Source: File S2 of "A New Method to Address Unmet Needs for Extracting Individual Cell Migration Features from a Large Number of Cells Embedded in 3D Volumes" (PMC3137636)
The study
The authors develop software that automatically detects and follows many individual unlabelled cancer cells in 3D collagen gels, by template matching and mean-shift tracking, to measure cell migration under different conditions.

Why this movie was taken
It is an example for checking automatic trajectories by eye. Cells in the gel are imaged by phase contrast (10x objective, no fluorescent marker); stacks of 60 slices, 8 µm apart, were taken every 4 min. Each frame is a mean-intensity Z projection, in grey, in one panel. Coloured lines are the computed trajectories; the small black crosses are probably current tracker positions, and colours probably just separate tracks (neither is explained). The printed time (0000 to 0189) has no unit and appears to be the frame number, so about 12.6 h in all. There is no scale bar. The cell line and gel mix are not stated for this file; the paper's named line is human U373 glioblastoma.

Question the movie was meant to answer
How do the cells move over time, and how do the drawn trajectories relate to them, including where cells are near one another?

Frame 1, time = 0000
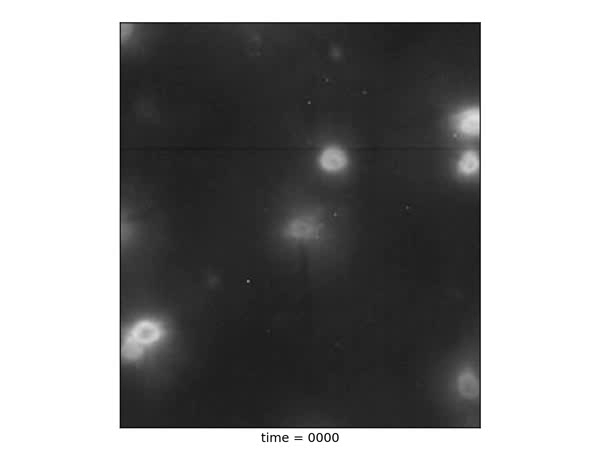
These are tumour cells, possibly U373 glioblastoma, scattered singly or in pairs through a collagen gel. To move in such a matrix, a cell typically pushes out an actin-driven protrusion, grips fibrils through integrins and uses actomyosin contraction to pull its body and nucleus through the pores; some cells squeeze through with weaker adhesion, and proteases can widen tight gaps. The experiment will follow each unlabelled cell every 4 minutes, asking how far and how persistently it travels and whether tracking keeps neighbours apart.

At the start most of the clear cells are compact and rounded, with phase contrast giving bright rims and halos, and none shows a definite protrusion. That suits cells that have not yet spread or polarised, though averaging through about 470 µm of depth would hide thin processes. The dimmer, less sharply bounded cell near the centre may be flatter, irregular in shape or simply blurred by the projection. Toward the lower left, a ring-shaped cell overlaps a second body: they could be touching, be daughters of a recent division, or lie at different depths. Two more cells sit close together at the right edge. No trajectories are drawn yet, so motility cannot be judged.

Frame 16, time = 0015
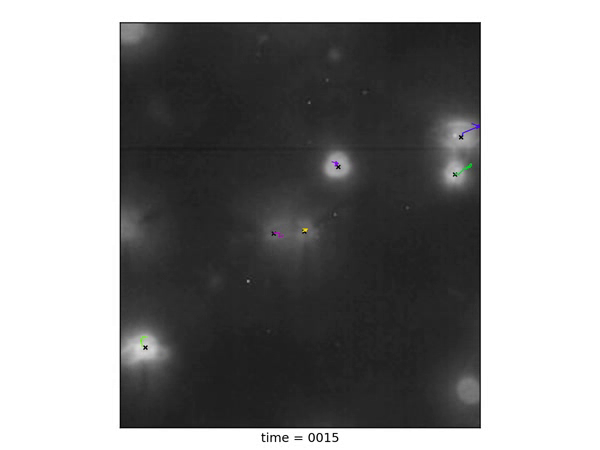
Over this first hour the cells show unequal motility. The right-edge pair shifts inward together, mostly after 0010, with the lower cell covering over half its own diameter while staying compact. Active traction on the collagen probably drives this, but their shared direction could also reflect local gel contraction. The round central cell moves only slightly and shows no clear protrusion. Several cells share a small downward shift, so some gel drift is possible; the fixed specks may be dust on the optics and cannot exclude it.

The dim central cell broadens into two faint lobes, and a second track begins by 0008. This fits cell elongation, division or two cells separating; no mitotic sequence is resolved. Faint streaks radiating from it may be protrusions or collagen under tension. At lower left, the overlapping bodies merge into one bright mass with a single track, so their identities are now ambiguous. From about 0014 this mass pushes a short, blunt process inward, a first sign that one of its cells is polarising. The upper right track partly follows the image border until that cell's body enters the field.

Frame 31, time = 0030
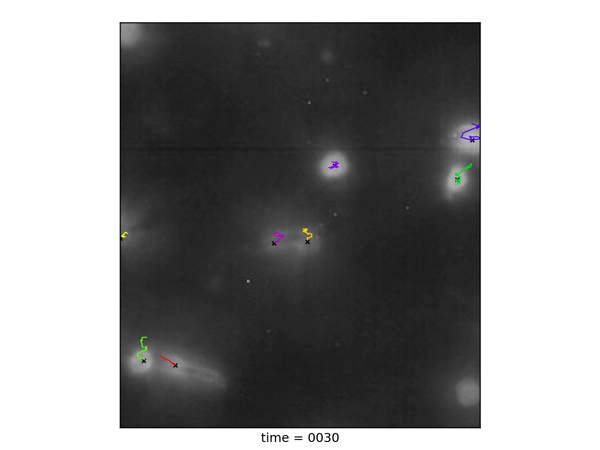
At lower left, one cell is polarising and stretching away from its neighbour, which suits mesenchymal-type invasion. The short process seen at 0015 broadens, and from about 0020 its far end advances steadily toward the lower right, by about one and a half round-cell diameters in roughly 40 min, leaving a long spindle beside a body that stays compact. Actin assembly and integrin grip on collagen probably extend the front; its rear still lies close to the round cell, so whether the two are attached is unclear. The merged mass therefore holds at least two bodies. The second track begins only at 0023, so earlier steps of the first may follow the merged mass rather than one cell, and the new marker advances less than the tip.

The right-edge pair uncouples: the upper cell withdraws outward by 0018 and only partly returns, while the lower cell stays nearby and elongates slightly. This weakens steady gel contraction as the cause of their earlier shift. The round central cell jitters without net travel, and the dim pair stays two-lobed.

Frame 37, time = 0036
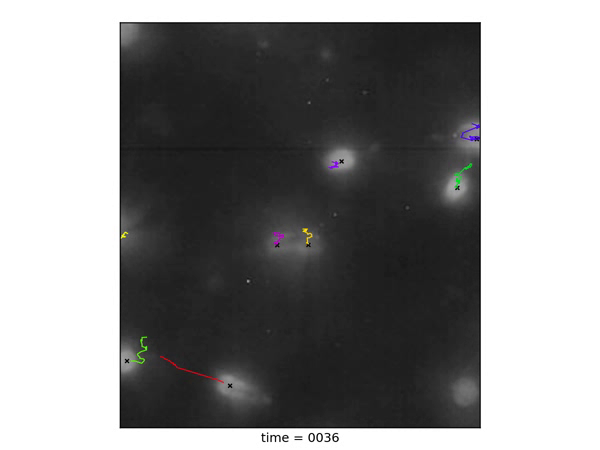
The lower-left spindle cell completes a migration cycle by freeing its rear. Its front sends out a thin tip by 0032; by 0033 the rear has pulled in, leaving a shorter, brighter body and a clear gap from the round neighbour. Elongation over tens of minutes, then shortening within about 4 min, suggests that tension built until rear adhesions gave way to actomyosin contraction. The cell then advances more gradually with its front still extended. The marker's single long step partly reflects recentring from the rear onto the shortened body, so it overstates cell speed.

The round neighbour moves the opposite way, faster once the two separate. A released attachment could contribute, but its steady travel over several frames looks more like migration than elastic recoil.

The round central cell, until now jittering in place, shifts toward the upper right after 0034 and becomes slightly oval. A faint streak appears ahead of it, probably a protrusion or strained collagen. The right-edge cells draw further apart, while the dim pair barely changes.

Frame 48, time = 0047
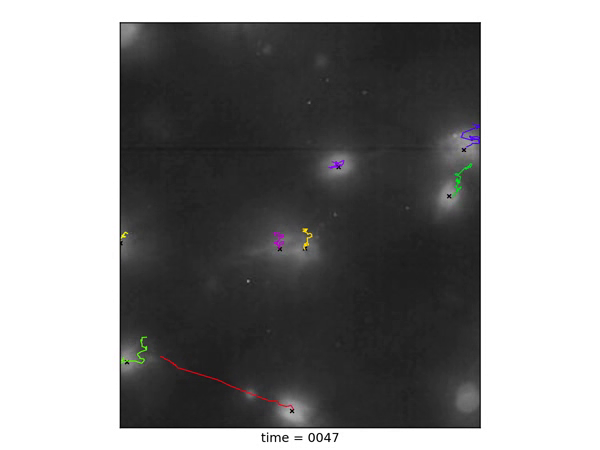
The spindle cell keeps invading, but its migration is uneven: it advances quickly to 0040 as its body shortens and rounds, then slows markedly. This suits contraction pulling the body up to its front before new grip is established. A small round body lies behind it from 0040 and does not follow. It may be cytoplasm or membrane torn from the rear, though the cell could simply have uncovered an object already in the gel.

The dim central pair changes most in shape: a streak extends outward from its left side after 0042, probably a protrusion, or collagen aligned by traction. At the right edge, the lower cell puts out a short process and its body shifts that way by 0047, while the upper cell re-enters. The left-edge cell also reverses inward, so its retreat was not sustained.

Several separate bodies, including passive-looking ones, move slightly down together, supporting gel or stage drift. The round central cell's return may be partly drift, and its earlier move was not lasting migration.

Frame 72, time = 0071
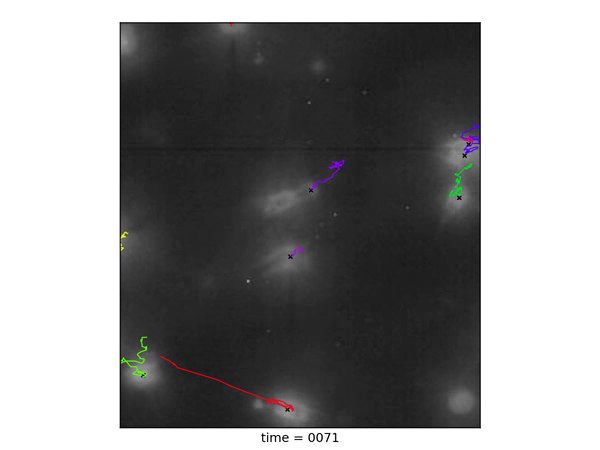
The round central cell switches from jittering in place to invading, suggesting that it has now established a stable front. It begins shifting by 0051, puts out a knobbed process toward the lower left by 0053, and becomes a long spindle by 0059. After 0063 a ring-like body, possibly the nuclear region, appears farther forward and the cell shortens, consistent with actomyosin pulling the bulk along an anchored protrusion. The marker stays near the rear, so its track understates the body's advance of roughly two round-cell diameters.

The earlier spindle cell stalls, stretching at both ends until about 0063 and then shortening. Its backtracking trajectory mostly reflects this shape change. Its former round neighbour returns inward by 0055, then hovers. At the right edge, the lower cell probes without moving: a thin process grows from about 0055, reaches roughly two round-cell diameters from the body centre by 0063, then fades, suggesting that it gained no lasting grip.

The "dim pair" now looks more like one branched, spread cell: one new track replaces its two by 0055, though loss or overlap of a second cell remains possible. At the upper right, a second track begins by 0059 without clear evidence of division.

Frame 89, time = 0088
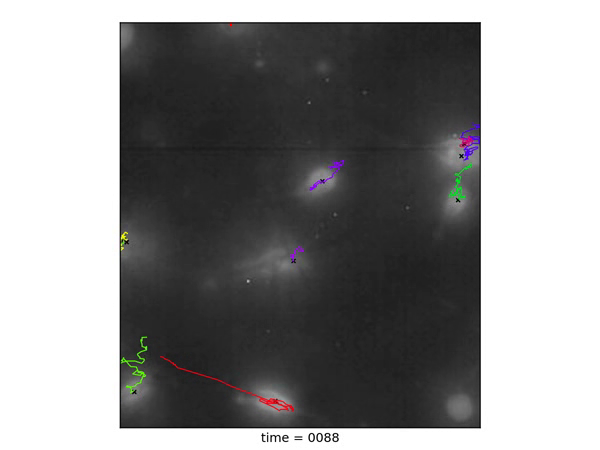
The round central cell reverses its invasion, so my earlier reading of a stable front was too strong. Its body shortens and edges back until about 0082, then returns quickly toward the upper right and is compact by 0088, having retraced most of its path. Probably its front grip weakened while rear adhesions held, so actomyosin contraction pulled the bulk backward. The marker, left near that rear anchor, moves far less than the body.

The lower spindle cell also backs up until about 0080, covering roughly a body length, then partly advances again. The small round body shifts rearward ahead of it, so it may be attached to the cell or pushed through deformed gel, rather than being passive debris. The former neighbour moves down and outward, partly leaving the field, then re-enters slightly.

The branched cell extends its left side into several long strands by 0088, probably protrusions or collagen aligned by traction, while its marked end barely moves: spreading without net migration. The bodies of the right-edge cells only jitter, but the lower one puts out a short, faint-tipped process again by 0088, along much the same line as its earlier probe.

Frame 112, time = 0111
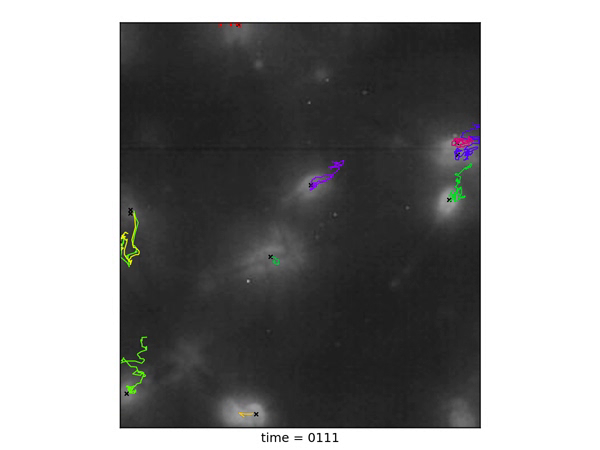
The lower spindle cell gives up its elongated form and travels rearward. It is compact by 0092, spreads backward into several lobes by 0103, contracts into a bright oval at 0107 and is two-lobed by 0111. The small body behind it stays separate until 0107, when the cell's outline reaches and covers it, so overlap or merging is a live alternative to division; contraction could look similar too. Its long track ends and a new one begins, so lineage is lost here.

The lower right-edge cell sends out a thin inward process again from about 0096, longer than its earlier probes. By 0111 its faint knobbed tip lies more than two body lengths away, while the body barely moves: probing before any translocation. The central cell re-advances along its earlier path after 0096, perhaps reusing a channel or aligned fibres.

The left-edge cell sends strands downward, then dims as a star-shaped cell appears below by 0111. It may have migrated there, although its two markers go upward. The branched cell's long strands shorten; its track restarts without clear division. The round lower-right cell, smooth until now, turns oval from about 0094 and has two unequal lobes by 0100. Unequal division, a large bleb or a second body sliding into view would all fit.

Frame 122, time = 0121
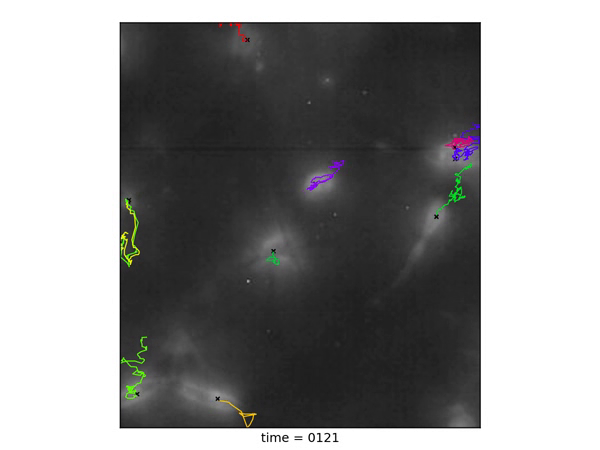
The lower right-edge cell turns its probing into invasion. By 0116 a continuous tapered process joins the body to the earlier faint tip, and the body slides along it by somewhat less than its own length while the tip extends again after 0118. This suits adhesion at the front holding while actomyosin pulls the bulk forward, and here the trajectory follows real translocation.

The lower spindle cell re-elongates and moves toward the star-shaped and corner cells. It looks two-lobed at 0118–0119 but forms one long body by 0121, which weakens division without excluding overlapping daughters. Faint strands now link the three cells, either as protrusive contacts or as collagen pulled taut between them. Its marker detours to the image border before recapturing the cell.

The branched cell withdraws its left strands by 0118 without travelling far. The central cell retracts and rounds again by 0121, so it is still oscillating; its marker stays with it, partly hidden beneath its own retraced track. The left-edge markers continue upward over little visible cell and are probably unreliable.

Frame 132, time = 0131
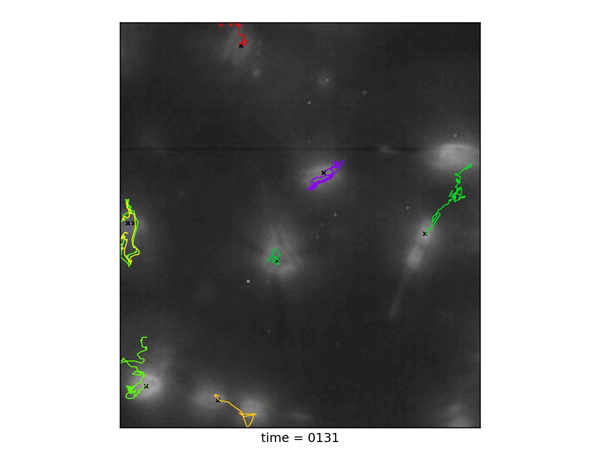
The lower right-edge cell keeps invading but redirects its front. Its process reaches out to a knobbed tip at 0123, shortens by 0124, then regrows along a steeper downward path to 0131. This suits failed grip followed by a new attachment. The body follows by roughly its own length and becomes beaded, perhaps as its bulk passes narrow gel pores. The marker rides near the rear.

The lower spindle cell splits into two lobes from about 0128; by 0131 the forward one extends a process toward the lower right, away from its neighbours. One cell squeezing forward or two separating cells would both fit, so I would not weaken division as before. Meanwhile the star-shaped cell draws toward the corner cell, and the strands linking them to the spindle fade. The corner cell, elongated until about 0129, abruptly rounds and brightens by 0131, as a contracting or detaching cell would.

The branched cell reshapes its strands without travelling. At the left edge, both markers return to one dim body, probably duplicate tracks. The upper right-edge cell becomes a broad, bright oval as its two tracks end.

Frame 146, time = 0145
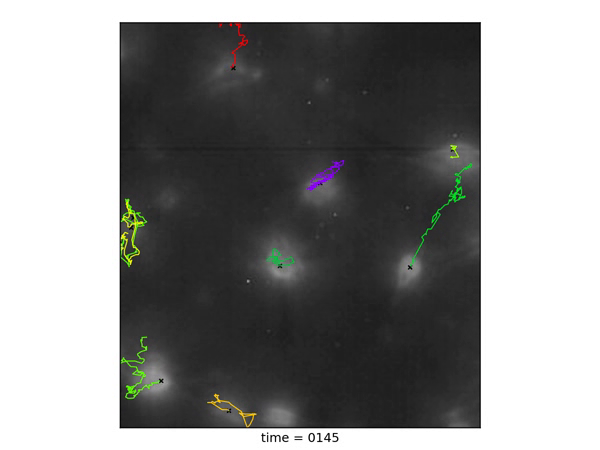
The lower right-edge cell ends its long extension by gathering itself into a compact body. Its front process fades from about 0136 while the beaded body shortens, and by 0140 the rear has pulled in well ahead of its former position. Actomyosin contraction and rear release probably drive this, with the front losing grip too, since the body stops far short of the earlier tip. The marker's jump at 0136 is mostly recentring from rear to body, so it exaggerates speed.

The lower two-lobed cell loses its rear lobe by 0143 as the forward lobe rounds up farther ahead. That favours one cell drawing its bulk forward, but a second cell leaving the focal depth remains possible. The marker is left on nearly empty gel. The star-shaped cell closes on the corner cell until the two look like one bright mass by 0145, through contact or overlap in depth.

The branched cell withdraws its strands and brightens into a compact body with little net travel; no division is visible. The central cell slips down by under half a diameter and stays compact. Passive bodies share perhaps half of that shift, so it is not clearly another swing. The upper-left cell migrates inward and spreads, with its marker following. A dim body moves inward from the left edge, possibly the cell those markers lost.

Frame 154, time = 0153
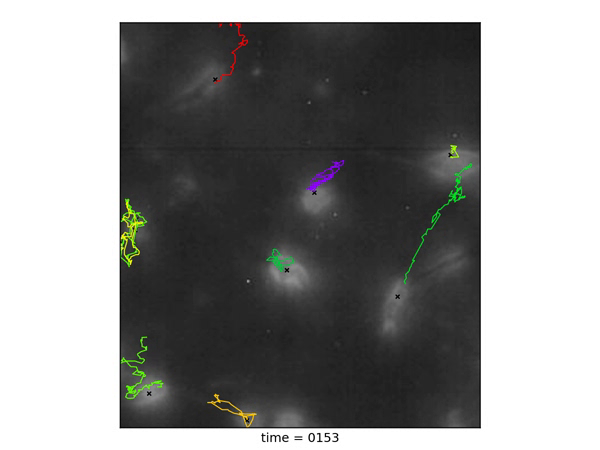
The lower right-edge cell begins another invasion cycle, so its compact state was a pause rather than an arrest. By 0148 it tapers again toward the lower left, and by 0150 it is a long spindle with a faint leading tip. By 0152 brightness has built up near the front, and by 0153 the rear is dim and drawing in. Actin-driven extension followed by actomyosin pulling the bulk onto new adhesions would fit. The marker stays near the rear until 0153, so the track lags behind this advance.

Behind it, an untracked streaked cell comes in from the right edge, most clearly after 0150, perhaps along collagen that its neighbour aligned or opened.

The upper-left cell stretches toward the lower left as its body follows. The branched cell, compact at 0145, becomes oval and edges toward the lower right, while the central cell drifts slightly down and stays round, its marker on the trailing rim. The lower marker still misses its cell.

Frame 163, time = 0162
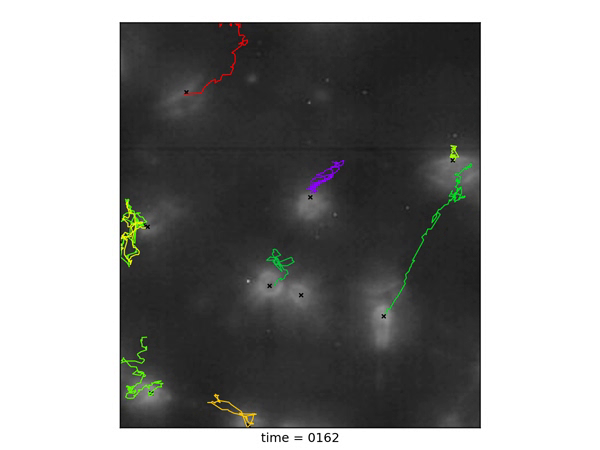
The branched cell, compact at 0145, resolves into two bodies. By 0156 two adjoining rounded outlines show within the mass, a faint strand reaches outward at 0160, and by 0162 two rounded bodies lie side by side, each with its own marker. Division after a compact phase is possible, but the mass is irregular throughout, and no smooth mitotic ball, chromosomes or cleavage furrow is resolved. Two cells long overlapped in the projection, as the original "dim pair" might have been, could equally have come apart.

The streaked follower advances much faster than the lower right-edge cell ahead of it. It slides toward the leader's rear by 0158, then broadens into a curved cap behind it by 0162, perhaps using collagen the leader aligned and slowing on contact, though depth could hide a gap. The leader shortens as its rear draws in and its front advances only modestly, but from about 0160 it sends a thin new process straight ahead. Its track stays on it despite the untracked neighbour.

The upper-left cell keeps moving toward the lower left, now heading back to the field's left edge, and shortens. The left-edge marker shifts onto a dim, streaked body, while the lower cell largely leaves the field.

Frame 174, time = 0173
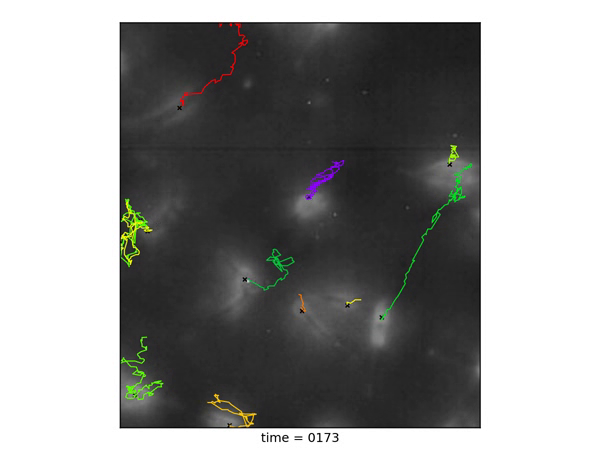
The two bodies from the branched cell now behave as independent cells: they re-spread and migrate apart. The left one is still round at 0164, sends strands toward the lower left by 0168, then shifts quickly outward and opens into a two-armed arch by 0173. Its partner dims and grows paired streaks toward the lower right from 0166. Daughters commonly re-spread like this after division, but two overlapped cells drawing apart would look the same.

The follower abandons the leader's path. Its cap behind the leader is tracked from 0166, then moves sideways toward the right-hand partner, with strands bridging them by 0169, either protrusions or tensed collagen. This resembles contact-induced repolarisation, but contact is unproven. The leader keeps its thin front process to about 0171, then loses it as its front stops advancing, so grip probably failed.

The upper-left cell elongates toward the lower left, its marker following. The upper right-edge cell sends out a thin inward process by 0169, which largely withdraws by 0173. The central cell stays put.

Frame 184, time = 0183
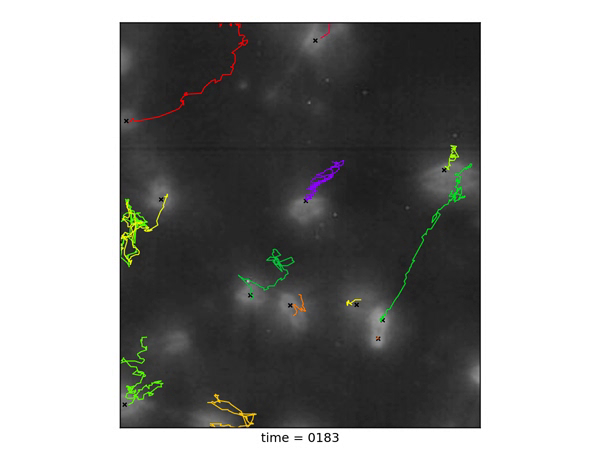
The left body from the branched cell now splits again, which argues against division as the source of these bodies. Its arch stretches toward the lower left by 0176, and by 0178 it has resolved into a compact ring-shaped body and a separate streaked one. The streaked body keeps moving away, farthest between 0182 and 0183, while the ring stays near the old position. A second division so soon after the first split is unlikely, so several cells probably overlapped in the projection. The marker stays with the ring, leaving the faster migrant untracked.

The right-hand partner loses its paired streaks within about 4 min, between 0182 and 0183, and becomes compact, suggesting adhesion release and contraction. The strands toward the follower fade too, and the follower settles nearer the leader. The leader remains stalled; its second marker, from 0179, comes without a clear division.

The upper-left cell speeds to the left edge by 0180 and largely leaves. The left-edge streaked cell moves upward and compacts, its marker following, while another cell enters from the top.

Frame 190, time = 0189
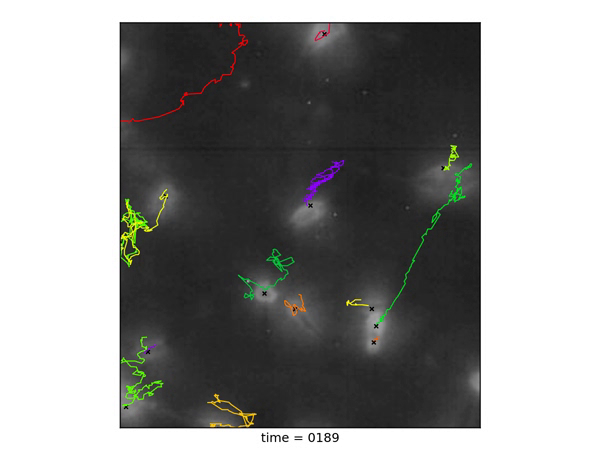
The streaked body that left the ring-shaped cell keeps migrating toward the left edge, fastest until 0186 and then slower. This separation supports its being a cell in its own right; a new track picks it up at 0186, so its origin beside the ring is missing from the data.

The ring moves the opposite way, toward its partner, mostly after 0187, becoming smaller and brighter, as a contracting cell might. The partner re-grows paired streaks toward the lower right from about 0186, along its earlier axis. Its compaction was therefore brief, and it may be re-gripping collagen it had already aligned.

The follower closes on the stalled leader's rear until their bodies nearly merge in projection. Contact is still unproven, and three markers now crowd what may be only two cells. The central cell elongates toward the lower left, perhaps starting another attempt along its old axis, with its marker on the opposite rim. The upper-left cell has left, ending its track.

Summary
Unlabelled tumour cells in collagen move in stop-and-go cycles. Typically, actin pushes out a process, integrins grip fibrils, and actomyosin pulls the body forward and frees the rear. The movie shows matching shape changes but not the molecules. Cells are mostly compact at 0000, then behave unequally. The lower-left spindle cell first protrudes at 0014, extends at 0020–0032, retracts its rear by 0033, then advances, stalls and turns back by about 0111. The central cell advances at 0051–0071, retreats by 0088 and re-advances after 0096; relative to the gel it gains almost no ground. The lower right-edge cell sends out short-lived probes (0055–0063, 0088), extends a longer one from 0096 and invades from about 0116, pausing near 0145. It resumes by 0148 and stalls after about 0167. It ends roughly six round-cell diameters from its start, mostly after 0111; about five remain once shared drift is removed. The branched cell spreads with little travel until it resolves into two bodies by 0162 and three by 0178. Earlier overlap now looks likelier than division. Faint passive bodies across the field move down together by about one and a half round-cell diameters over the movie while specks, probably dust on the optics, stay fixed, so the gel as a whole drifts or deforms.

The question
The movie answers this partly. Cells move intermittently, with different persistence and frequent reversals. Trajectories follow compact or steadily moving cells well: the lower right-edge cell (0116–0121, 0153–0189) and the upper-left cell (0145–0180) have tracks that match their routes. The drawn tracks include the shared downward drift, which matters most for cells that travel little. Tracks also mislead when cells change shape: markers sit at the rear and then jump on recentring (0033, 0136), or barely register body movement (central cell, 0059–0088). Near neighbours, identities become uncertain: cells merge at lower left (0015), one track replaces two (0055), a new track starts without its origin (0186), and three markers crowd what may be two cells (0189). Some markers lie on almost empty gel (0121, 0145). The projection hides depth, so contact and division stay unresolved.

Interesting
1. The central cell shuttles along one axis for hours, with two clear out-and-back swings (0051–0125). It may be reusing a channel or aligned fibres, or its two ends may compete for grip. In cell-derived matrix some cells likewise move back and forth about a constant position, and directed motion there goes with a time shift between the front and back cycles (PMC9395190). The repeated axis is clear; the cause is a guess. Reflection imaging of collagen, with protease or myosin inhibition, could separate these.

2. A cell, untracked at first, runs toward the invading leader's rear (0150–0162), turns aside (0164–0169), then closes in again (0183–0189). This could reflect guidance by remodelled collagen and contact-induced repolarisation. The approach is fairly certain, contact is not. Membrane labels in full 3D would test contact; laser-ablating the leader would test whether its track alone guides the follower.

3. A small round body appears behind the spindle cell at 0040, shifts with its retreat (by 0088) and is covered by the cell at 0108. It could be a torn rear fragment, perhaps still tethered, or an object already in the gel. Detached, nucleus-free protrusions are known from cells in cell-derived matrix (PMC9395190). Confidence is low; membrane and nuclear labels would tell.

